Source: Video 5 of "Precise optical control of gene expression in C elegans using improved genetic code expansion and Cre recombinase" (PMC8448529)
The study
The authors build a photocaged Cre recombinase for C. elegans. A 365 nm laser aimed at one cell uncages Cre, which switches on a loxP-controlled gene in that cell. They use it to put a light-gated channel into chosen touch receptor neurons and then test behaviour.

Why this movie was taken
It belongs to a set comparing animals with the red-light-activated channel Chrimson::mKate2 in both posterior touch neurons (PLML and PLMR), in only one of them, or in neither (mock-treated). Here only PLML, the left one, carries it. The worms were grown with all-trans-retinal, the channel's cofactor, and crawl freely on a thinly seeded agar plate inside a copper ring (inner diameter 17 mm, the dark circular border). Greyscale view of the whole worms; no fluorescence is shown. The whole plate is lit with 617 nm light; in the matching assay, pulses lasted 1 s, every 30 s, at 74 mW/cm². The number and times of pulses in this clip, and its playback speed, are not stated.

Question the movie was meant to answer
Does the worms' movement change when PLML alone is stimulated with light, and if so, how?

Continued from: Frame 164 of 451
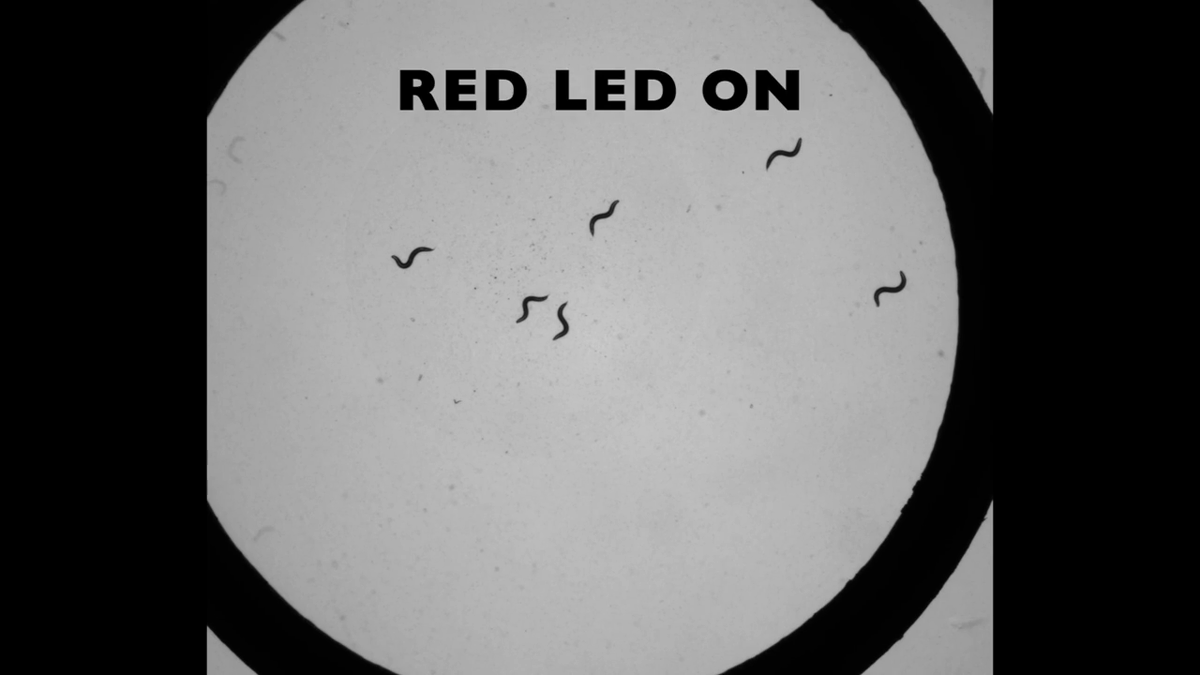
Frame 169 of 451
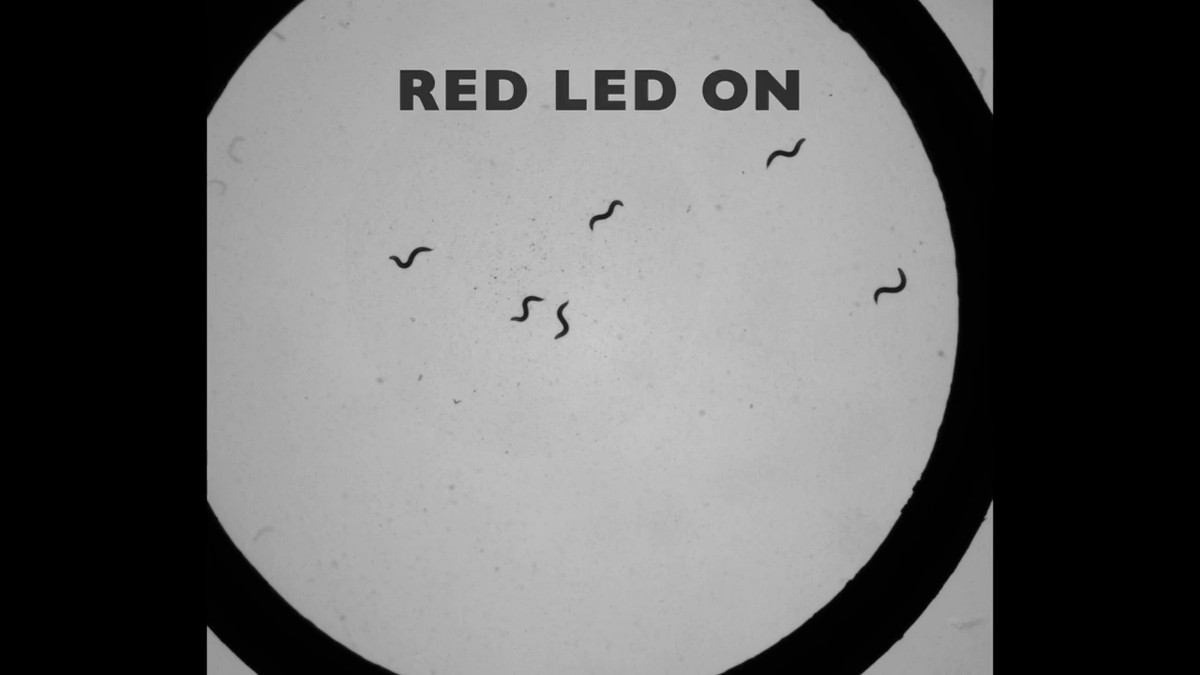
Most worms are now speeding up forward, as expected if PLML alone can recruit PVC and, through it and AVB, the B-type motor neurons. Over two new images the middle worm and the left animal of the close pair glide about 9-10% of a body length, drawing in their tails behind bending heads. The worm closest to the ring advances about 6% as its hook opens, a forward run replacing its stalled turn. The left-hand worm and the upper worm near the ring move about 3% each, the upper one only in the last image, so it starts later than the others. At baseline, five worms crept at most about 5% in nearly 50 frames.

The second worm of the pair is the exception: it backs another 4-5% along its track, so its backward circuit is still in control despite the light.

A reaction to light itself looks unlikely, because in the paper's mock-treated movie none of five worms tracked clearly speeds up during its pulse. The label is fading, but the ring still glows, so the pulse is continuing.

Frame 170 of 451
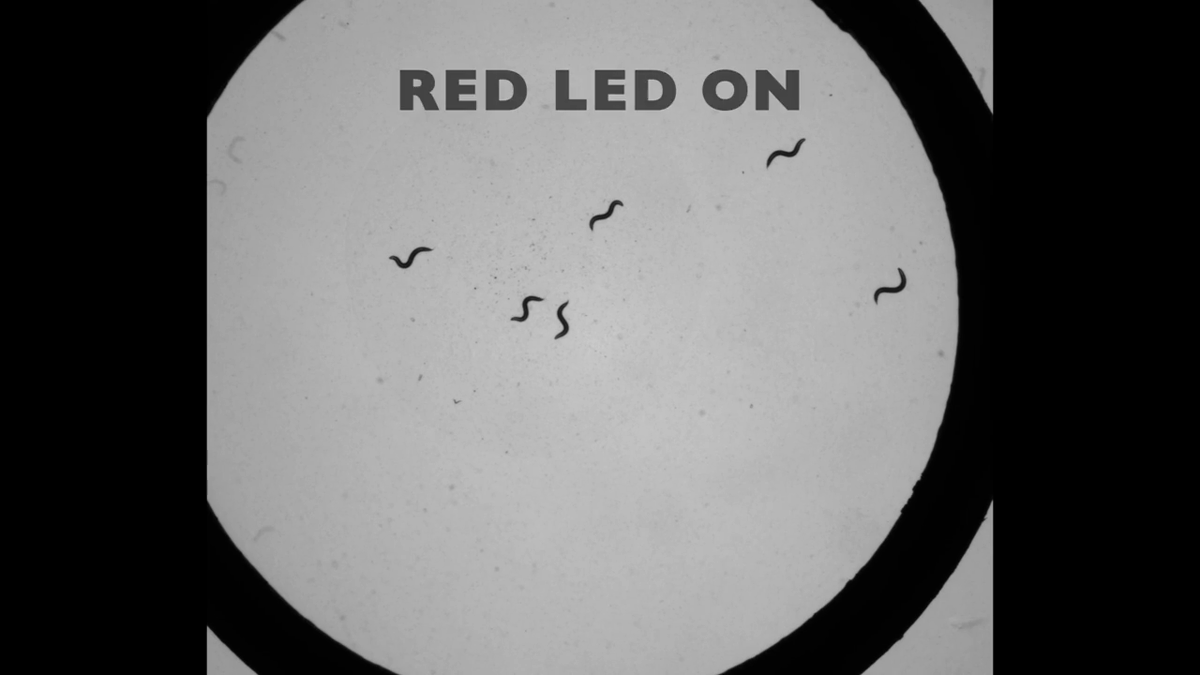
None of the six worms visibly moves in this single frame. The middle worm and the left animal of the close pair, which had just been gliding forward, hold the same bends and positions. No new worm image has arrived, so the stillness does not show that PVC drive has dropped or that the forward runs have ended.

Only the label fades further. The ring still glows about 0.6 s after the light came on, so PLML is probably still depolarized.

When the light does go off, Chrimson should close well within a second; its closing time constant is about 25 ms in cultured cells (PMC5931537). Forward runs after tail touch usually outlast the stimulus in other studies. If the worms keep travelling after the glow is gone, that would suggest that the command interneurons and motor circuit are sustaining a run that PLML only had to start.

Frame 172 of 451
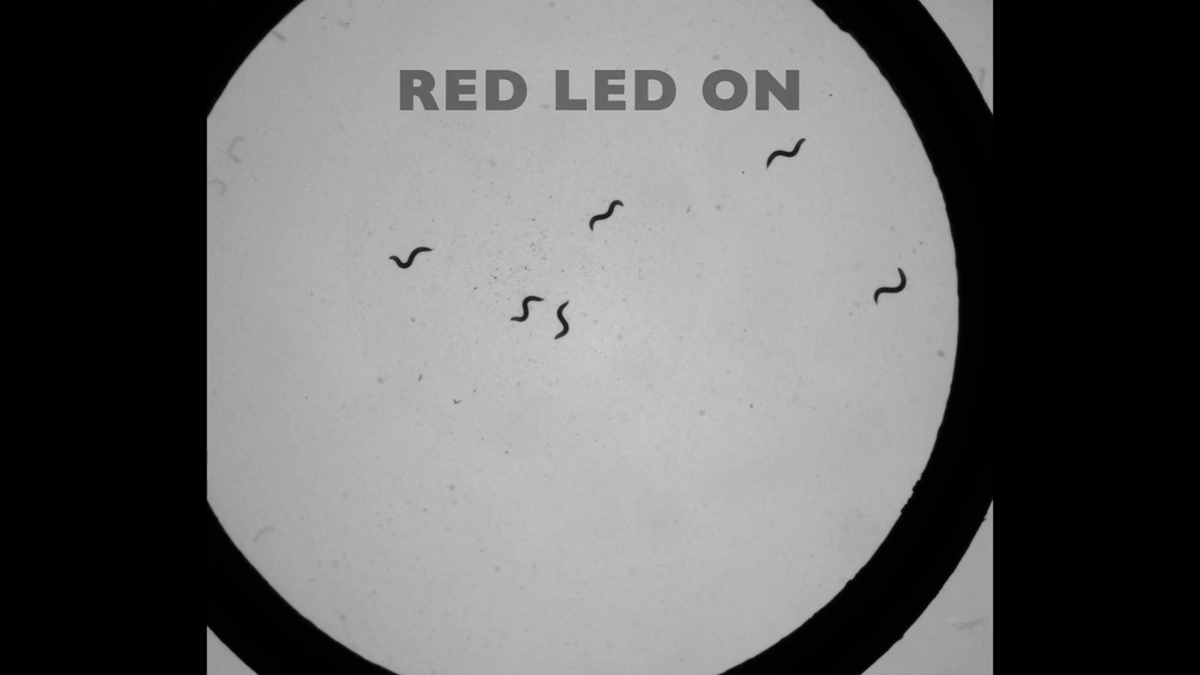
None of the six worms visibly moves over these two frames, because the worm image has not refreshed since frame 169. The middle worm and the left animal of the close pair, the two that had glided furthest, keep the same bends and positions, and the worm closest to the ring still holds its head curved back.

At the pace seen up to frame 169, the gliding worms should have advanced a few percent of a body length since then. A real halt would require forward drive from AVB and the B-type motor neurons to drop in all of these animals at the same instant. Six independent nervous systems are unlikely to do that, which also argues for a repeated image.

The label fades but the ring still glows, so Chrimson is probably still open and PLML still driving PVC. This interval neither supports nor weakens the idea that PLML alone can start a forward run; the next real displacement has to decide that.

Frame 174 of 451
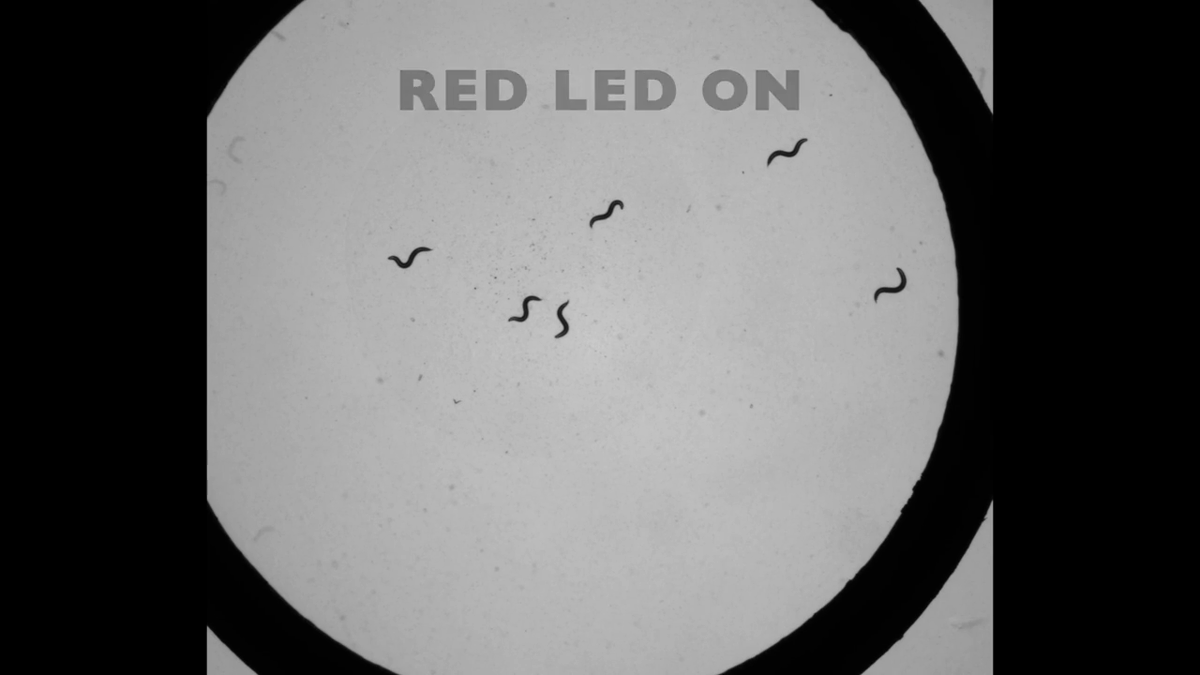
The forward runs are continuing, which supports PLML raising forward drive without direct stimulation of PLMR. The left animal of the close pair slides another 5% of a body length along its track. The left-hand worm and the upper worm near the ring advance about 2% and 4%, the worm closest to the ring about 2%, and the middle worm draws its rear in behind its bent front by about 5%. They travel on different headings, each along its own axis, so their forward circuits are moving them rather than the plate shifting.

All of this happens in one step, when the worm image refreshes, so the forward run did not pause at frames 170-172. If the countdown marks seconds, the fastest steps amount to roughly a third of a body length per second, a brisk run for *C. elegans* and far above the earlier creep.

The second worm of the pair still backs slightly, now more slowly, so its reversal is weakening while the light is on. Recruitment of PVC and AVB, or the state each animal was in when the light came, probably differs between animals.

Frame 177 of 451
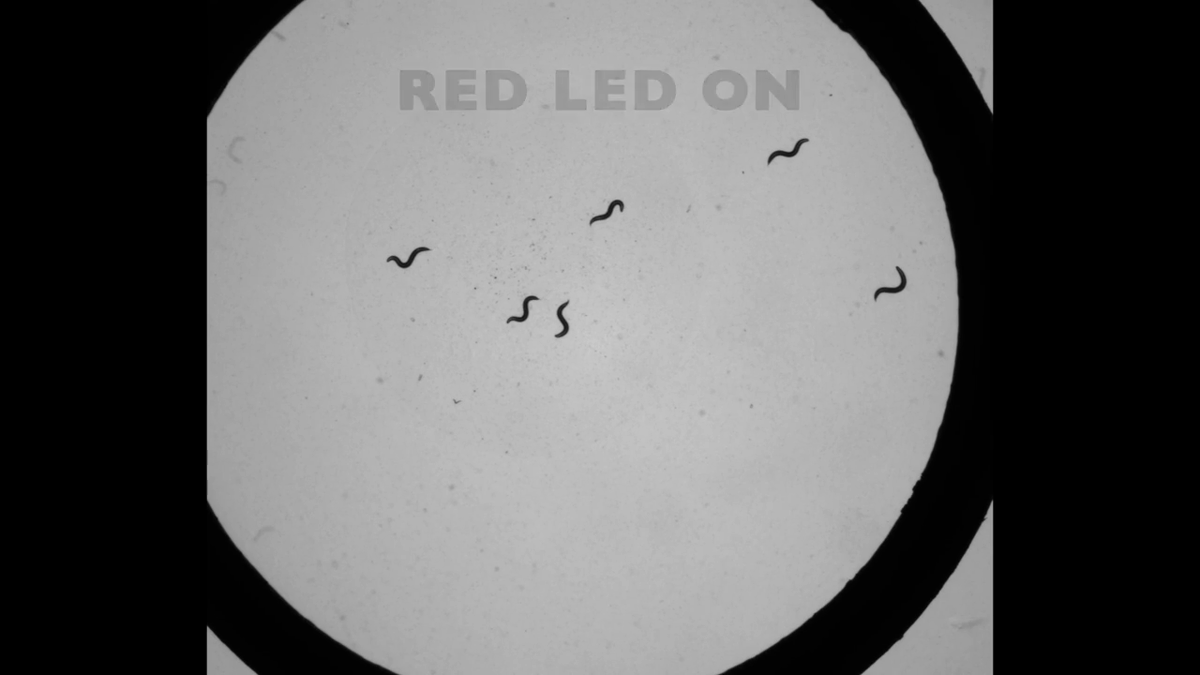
The forward runs are continuing at a steady pace, so PLML is probably still feeding AVB and the B-type motor neurons: the label fades, but the ring still glows. The middle worm and the left animal of the close pair advance about 5% of a body length along their tracks, much as in the previous step. The left-hand worm, the upper worm near the ring and the worm closest to the ring each slide forward by nearly 3%, on their own headings. Bends pass back along the body while each worm follows its own path.

All the movement arrives in the last frame, at the four-frame refresh of the worm images, so the still frames between say nothing about pausing.

The second worm of the pair has stopped backing and holds its place. Its reversal lasted roughly 0.7 s at the countdown's pace, so either it ended by itself or the forward drive from PLML has now overcome it. Five of six worms are therefore running forward, though at different speeds.

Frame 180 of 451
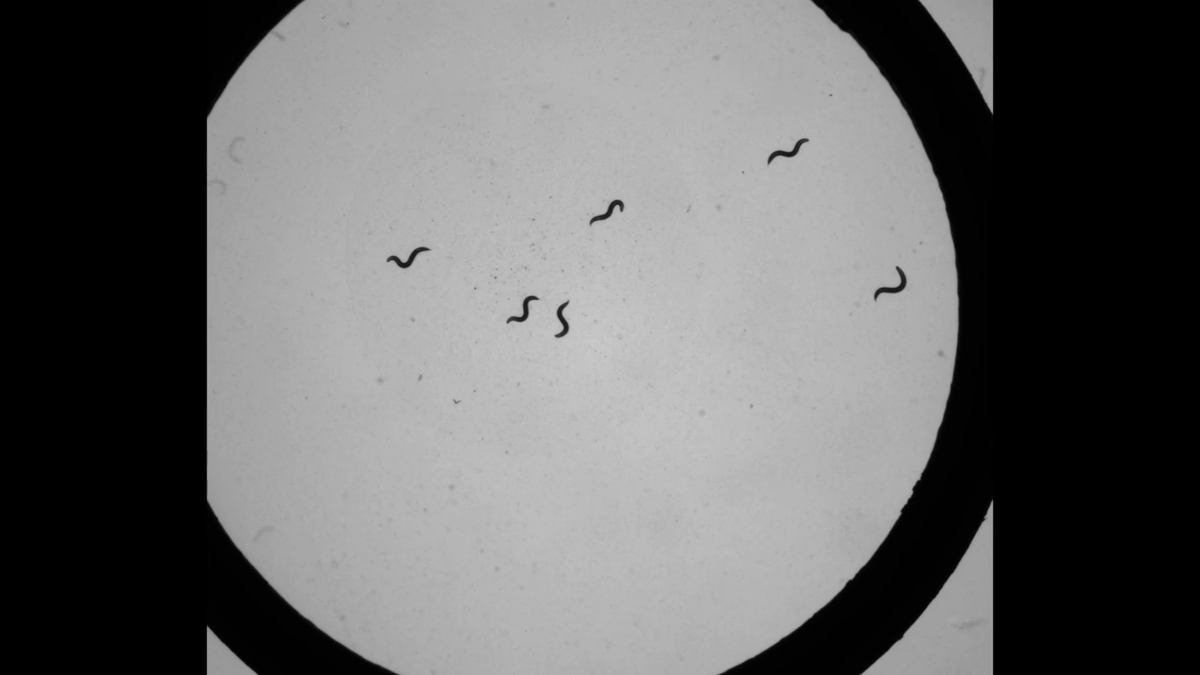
None of the six worms visibly moves over these three frames, which fits the four-frame refresh of the worm images and does not mean the forward runs have stopped.

The "RED LED ON" label has now disappeared, about 0.9 s after it began to appear at the countdown's pace, but the light is probably still on: the faint glow of the ring and of one patch of agar has not dropped. The label therefore only approximates the pulse, and PLML is probably still depolarized and driving PVC in this frame.

Once the light does end, Chrimson should close within about a tenth of a second, given its closing time constant of about 25 ms in cultured cells (PMC5931537), so PLML should soon stop driving PVC. The worms can then show whether forward movement needs continued PLML input. If they keep travelling well beyond that point, AVB and the motor circuit are probably sustaining the run; if they fall back to their earlier creep, the response was tied to the stimulus.

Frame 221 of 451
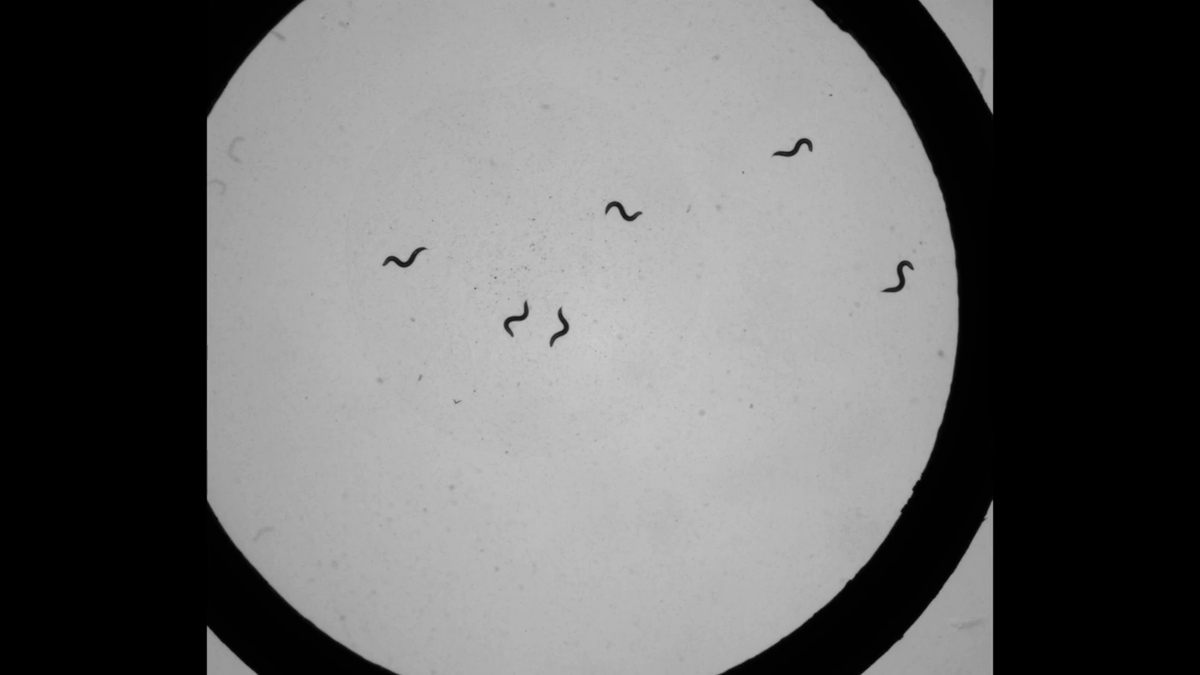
The forward runs outlast the light briefly, then slow in most worms. This suggests that AVB and the B-type motor neurons can carry on for a moment without PLML drive, but that a single pulse does not lock in a long run. The ring's glow disappears at frame 185, so the light lasted about 1.1 s at the countdown's pace, close to the 1 s pulses of the matching assay. Playback is therefore near real time.

The second worm of the close pair switches from backing to a forward run just before the light ends, then takes its fastest steps, about 5% of a body length each, right after it. All six worms are now moving forward. The middle worm threads its body through one bend and forms another at its head, and the worm closest to the ring straightens its hook and advances toward the ring.

From about frame 201, half a second after the light, the left-hand worm is almost still and four others are down to roughly 1-2% of a body length per refresh, while the middle worm keeps travelling at 3-4%. None visibly reverses. The falling drive is probably PLML repolarizing and PVC activity decaying, perhaps with food-related slowing returning.

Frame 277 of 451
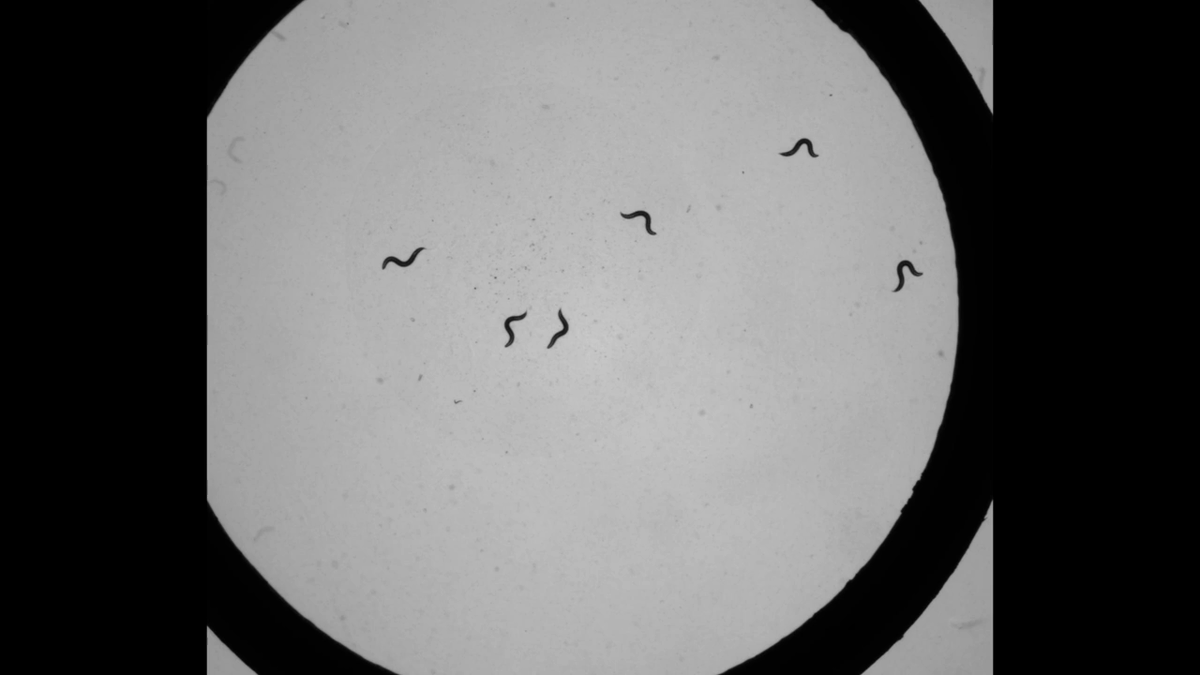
The response to PLML is winding down at different rates in different worms, as expected if the light pulse only starts a forward run and each animal's own command circuit decides how long it lasts. The middle worm travels about half a body length along its track, drawing its rear through the old bends while its head turns to one side. It probably still has AVB and B-type motor neuron drive, well after Chrimson should have closed.

The worm closest to the ring keeps advancing ringward by roughly a fifth of a body length while curling its head, though its earlier reversal makes it a poor test of PLML. The left animal of the close pair slides on by about a quarter of a body length, mostly early in the interval, then nearly stalls. The upper worm advances about 15%; the left-hand worm and the other of the pair barely move, by only about 4%.

None reverses, so the forward state is fading without visibly switching to AVA-driven backing.

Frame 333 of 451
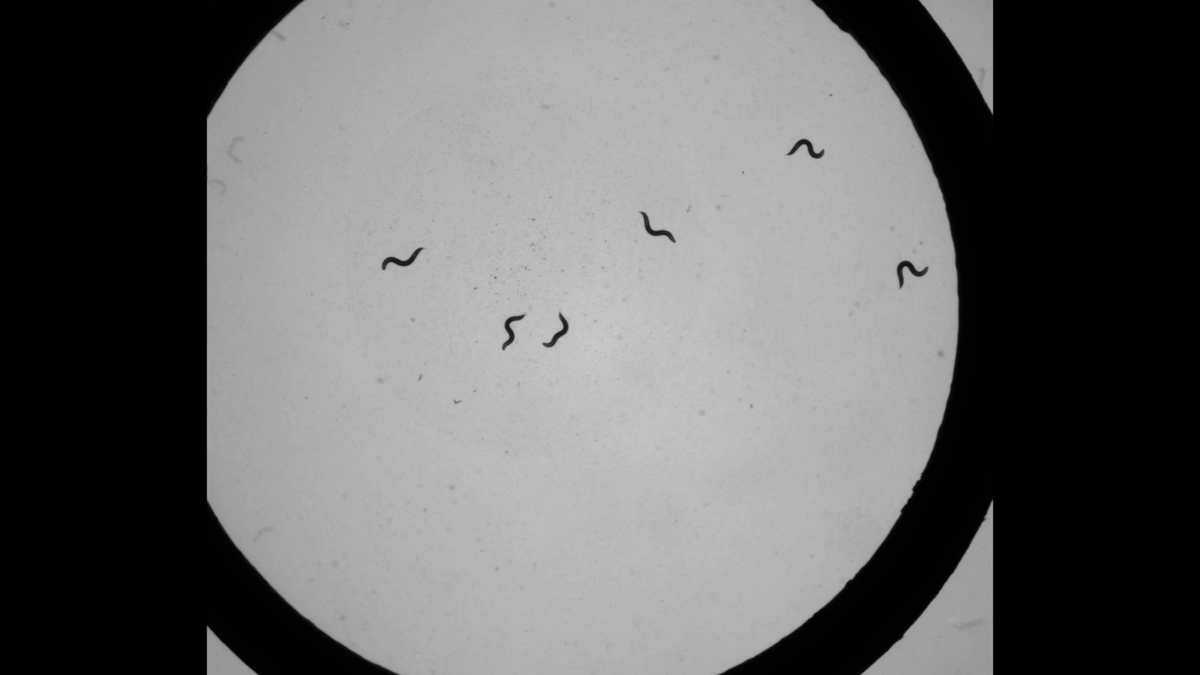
The worms are settling into individually paced forward crawling, so most of the shared push from PLML has probably decayed. At the countdown's pace, this interval runs from about 3 to 5 s after the label vanished, long after Chrimson should have closed.

The middle worm still travels steadily, by roughly 40% of a body length. Its leading end bends one way and then the other while the rear is drawn through the old curves. This alternation fits dorsal-ventral waves still driven by AVB and B-type motor neurons. Whether PLML's pulse left that lasting forward state or the worm is running spontaneously cannot be separated.

The upper worm advances nearly a fifth of a body length and curls its leading tip, and the worm closest to the ring moves slightly less. The close pair only creep, the second bending its leading end, while the left-hand worm is almost stationary, resembling the baseline dwelling. None reverses, so I see no switch to AVA-driven backing.

